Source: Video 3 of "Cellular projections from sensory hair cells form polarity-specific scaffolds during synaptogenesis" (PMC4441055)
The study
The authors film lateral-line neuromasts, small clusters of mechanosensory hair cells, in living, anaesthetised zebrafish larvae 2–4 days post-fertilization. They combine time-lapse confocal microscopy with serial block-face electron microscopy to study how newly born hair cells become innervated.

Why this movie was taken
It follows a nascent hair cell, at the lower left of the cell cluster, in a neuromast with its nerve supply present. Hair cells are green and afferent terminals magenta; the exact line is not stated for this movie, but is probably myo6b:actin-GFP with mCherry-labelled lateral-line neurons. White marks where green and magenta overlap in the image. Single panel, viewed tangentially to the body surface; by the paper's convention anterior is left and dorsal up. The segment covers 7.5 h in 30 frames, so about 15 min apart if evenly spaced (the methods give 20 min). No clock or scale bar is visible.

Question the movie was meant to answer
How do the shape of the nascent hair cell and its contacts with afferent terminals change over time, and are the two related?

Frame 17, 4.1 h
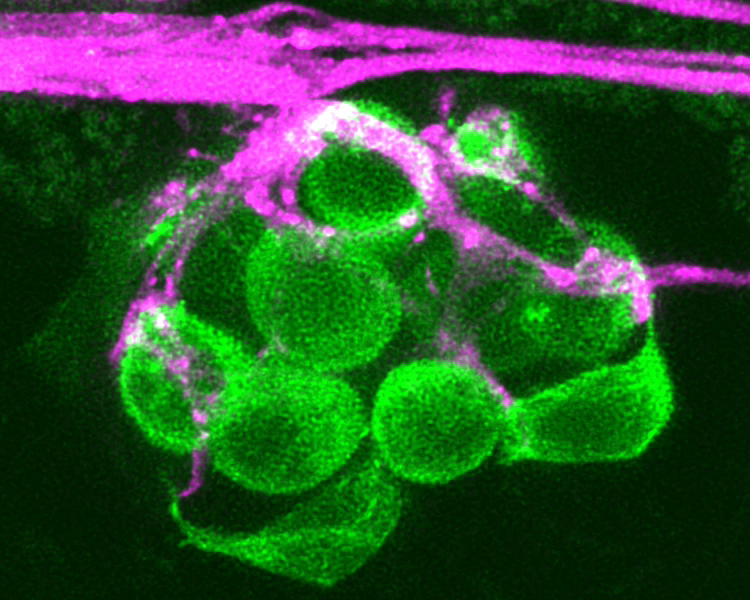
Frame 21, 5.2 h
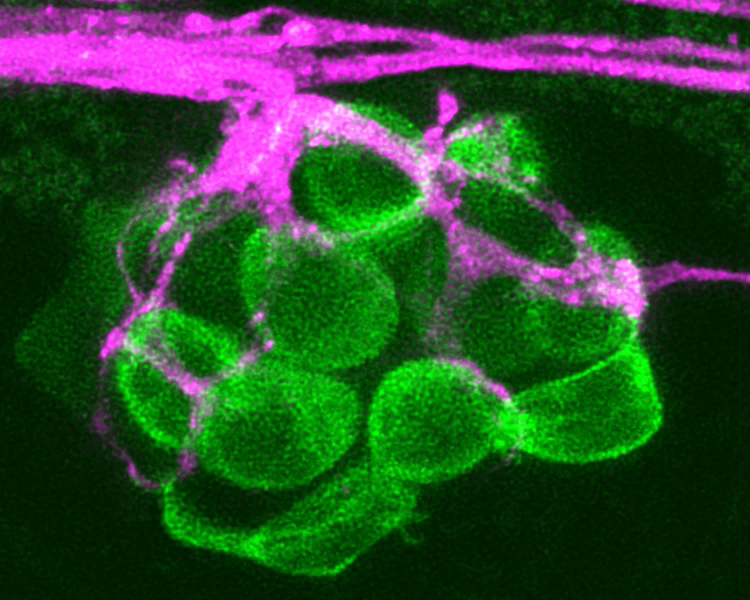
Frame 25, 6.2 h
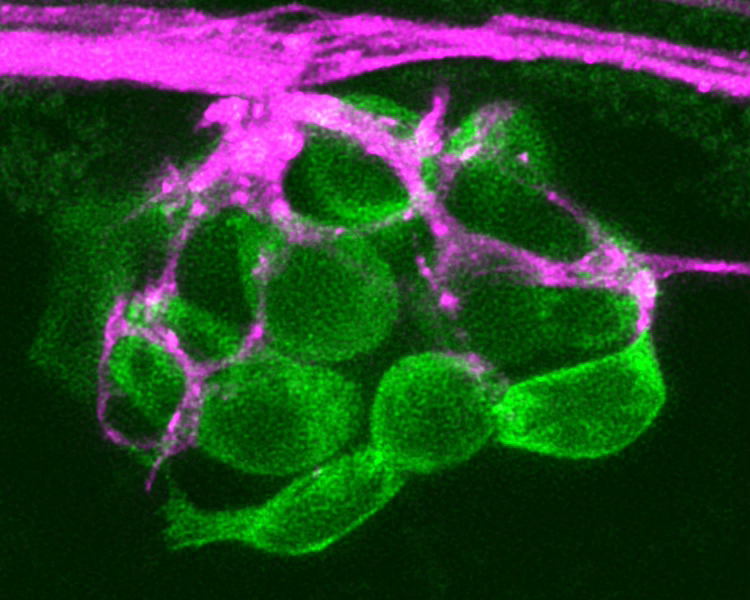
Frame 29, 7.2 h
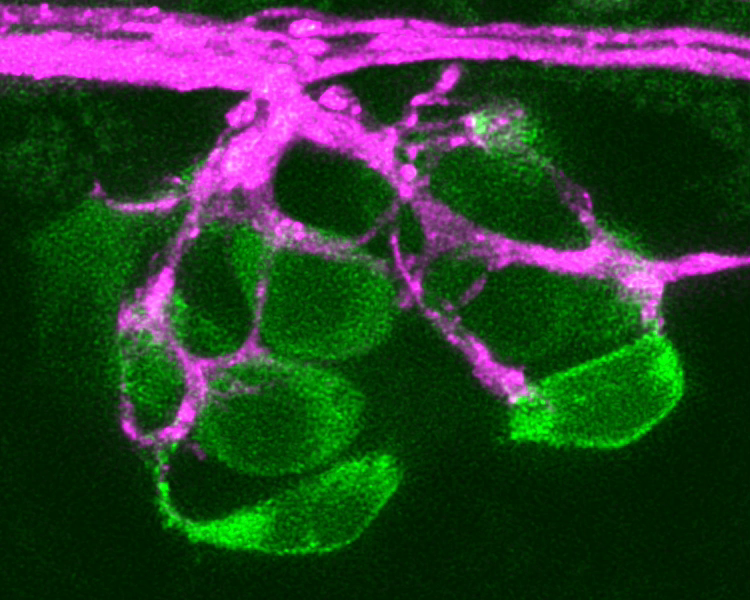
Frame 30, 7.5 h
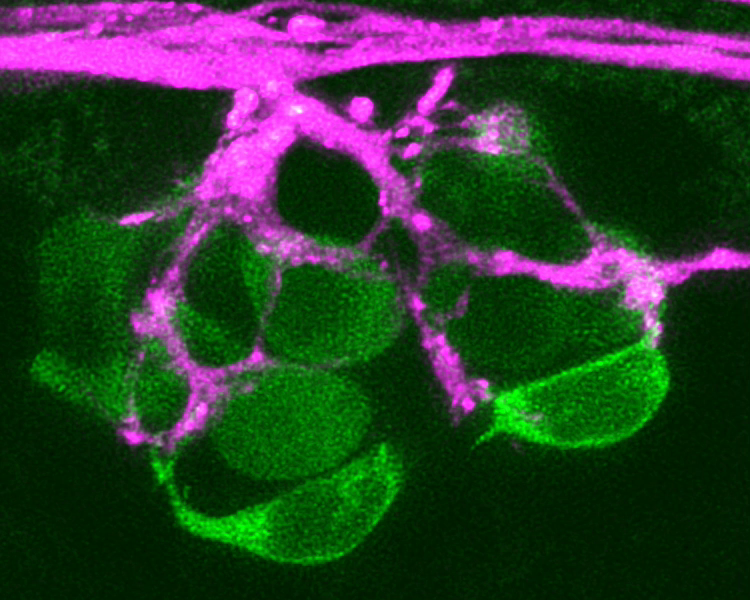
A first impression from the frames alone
A mature hair cell disappears within one interval, and the afferent strand that lay on it then thickens toward the possible sister. Frames: the round cell is sharp and complete at 6.7 h. At 7.0 h only faint haze remains, while both young neighbours and the hair cell just anterior stay in view. The strand on its flank persists through the empty space, thickens by 7.2 h and ends on the young cell's anterior corner, then pulls back and frays at 7.5 h. Inference: if the cell was truly lost (death, extrusion or phototoxicity), its afferent may have been rapidly offered to a neighbouring young cell, a form of partner replacement. A focal or projection shift is a serious alternative because a dorsal hair cell fades over the same period.

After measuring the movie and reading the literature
Two hair cells vanish; no nerve switching shown
Near the end of one 7.5-hour film, 2 of the roughly 10 sensory hair cells in a fish sense organ drop out of view within about half an hour, and the nerve branch by one of them looks thicker afterwards, but it was already touching the young neighbour hours earlier and the lost cells might only have left the imaged depth.

What could not be tested comes first: there is no z-stack, no death marker and no later frame, so real loss cannot be separated fully from a move out of the imaged depth. The test for partner switching that could be run came out against it.

Two of about ten hair cells vanish in one movie. The ventral round cell falls from 53.5 to 22.9 in one interval and to 14.0 by frame 30, while six tracked neighbours fall 12-23%. The dorsal cell loses its rim and turns patchy at frame 28 and is a dark hole at frames 29-30. The same detector finds no other patch above 1823 px in this movie, and no abrupt loss was recognised in three other movies.

I favour real loss, at about 0.6: neighbours stay sharp and in place, and the dorsal cell changes texture before it goes. The cause is untested; light or handling stress is only plausible. The main rival rose on checking. In Video 2 a dorsal cell position falls from 171 to about 50 and returns to 147, so a nerve-framed dark hole can refill. That change was slow and went with cell shifts, unlike the one-step event here, but it forbids certainty.

The afferent strand on the ventral cell is dimmer at frame 28, then 1.7-1.8 times its frame-27 signal at frame 29. It exceeds all earlier values measured, yet earlier two-step rises reached 1.63, the ring round the other lost cell did not change (0.98), and a fine-neurite box with no loss rose 2.19 times. Thickening specific to cell loss is thus not shown. Nor is movement toward the young cell: the strand had been at that junction since 1.6-2.3 h and on the cell repeatedly, its tip makes no net advance beyond the cell's own movement, and its broad end draws off at frame 30. The young cell then extends a process, although the paper links stable contact with retraction. Sisterhood is unsupported.

The paper's text, five figures and legends do not mention hair cell loss; Figure 3C shows the ordinary growth of afferents along projections. The nearest paper opened reports motile and stable afferent neurites and incomplete retraction after drug killing. What remains is an uncontrolled anecdote, useful mainly as a caution about the last three frames of Video 3. The original stack at 6.7-7.5 h would settle loss; sham-controlled ablation of one cell would test the nerve response.

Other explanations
1. Cells left the projected depth (tissue tilt, focus or apical displacement) but survive: about 0.35. For: Video 2 dorsal disc fell from 171 (frame 1) to about 42-56 (frames 8-16) and returned to 147 (frame 24) while its tracked neighbours did not follow this course; general dimming at frame 28; no bright apical bundles are visible, so the movie may be a partial basal projection. Against: in Video 2 the change took many frames with cells shifting relative to each other; here it is one step with neighbours in place. The Methods name maximum projections. Not excluded.
2. Partner replacement by the freed afferent: about 0.05. For: strand signal 1.7-1.8 times higher at frame 29, ending on the young cell. Against: earlier contact, dimmer at frame 28, no net tip advance, pull-back at frame 30, 1 of 2 lost cells only, and larger change in a box without loss. Synapses and polarity cannot be seen.
3. Bleaching or splice: below 0.05. Bleaching is gradual and shared; nerve and young cells continue across the step.
4. Thickening by unmasking, relaxation or swelling of the branch versus ordinary remodelling: cannot be told apart.
5. 'Possible sister': untested, no division in the movie. The round cell is already bright and round at frame 1 and the young cell dim and elongated, which by the paper's staging argues against it.

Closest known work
Nearest: PMC2637426 (opened, passages). Same: live imaging of lateral-line afferents with motile and stable neurites; dendrites do not fully retract after hair cells are killed; contacts re-form on cells of the same polarity. Differs: drug kills many cells, followed over many hours to days. What is left as new here is only an anecdotal loss of 2 cells in an untreated-looking organ, at 15-20 min steps, with branches in place for 2-3 frames.
PMC8319552 (opened, passages): single hair cells swell and burst in time-lapse; mutant, no afferent followed in the passages read.
PMC7820375 (opened, passages): neomycin death and macrophage response; no neurite result in the passages read.
PMC11318972 (opened, passages): remodelling arbors, attraction to Sema7A; not after cell loss in the passages read.
PMC8555980 (abstract only): neurite retraction and hair cell injury after mechanical overstimulation.
Pujol-Marti 2014 (reference list only; not opened): a lead on a constantly remodelling organ.

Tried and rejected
Bleaching as cause. Whole-field loss of focus (surviving edges stay sharp), though a local depth change is not rejected. Saturation as cause of thickening (at most 1.3% of box). General rise of red (nerve control, left bundle, right hub flat; but one fine-neurite box rose 2.19 times). Tip advance. Collapse of afferent ring round the dorsal cell (8786, 8572, 9004, 8053 px). Extruded body or fragments in field (none found; green patch over the nerve in frame 28 resembles patches in earlier frames). Limits: the lost-patch detector also picks up moving young cells, up to 4499 px in Video 6, so it does not by itself separate loss from movement; the Video 2 disc uses a fixed offset from one tracked cell, so rotation enters it.

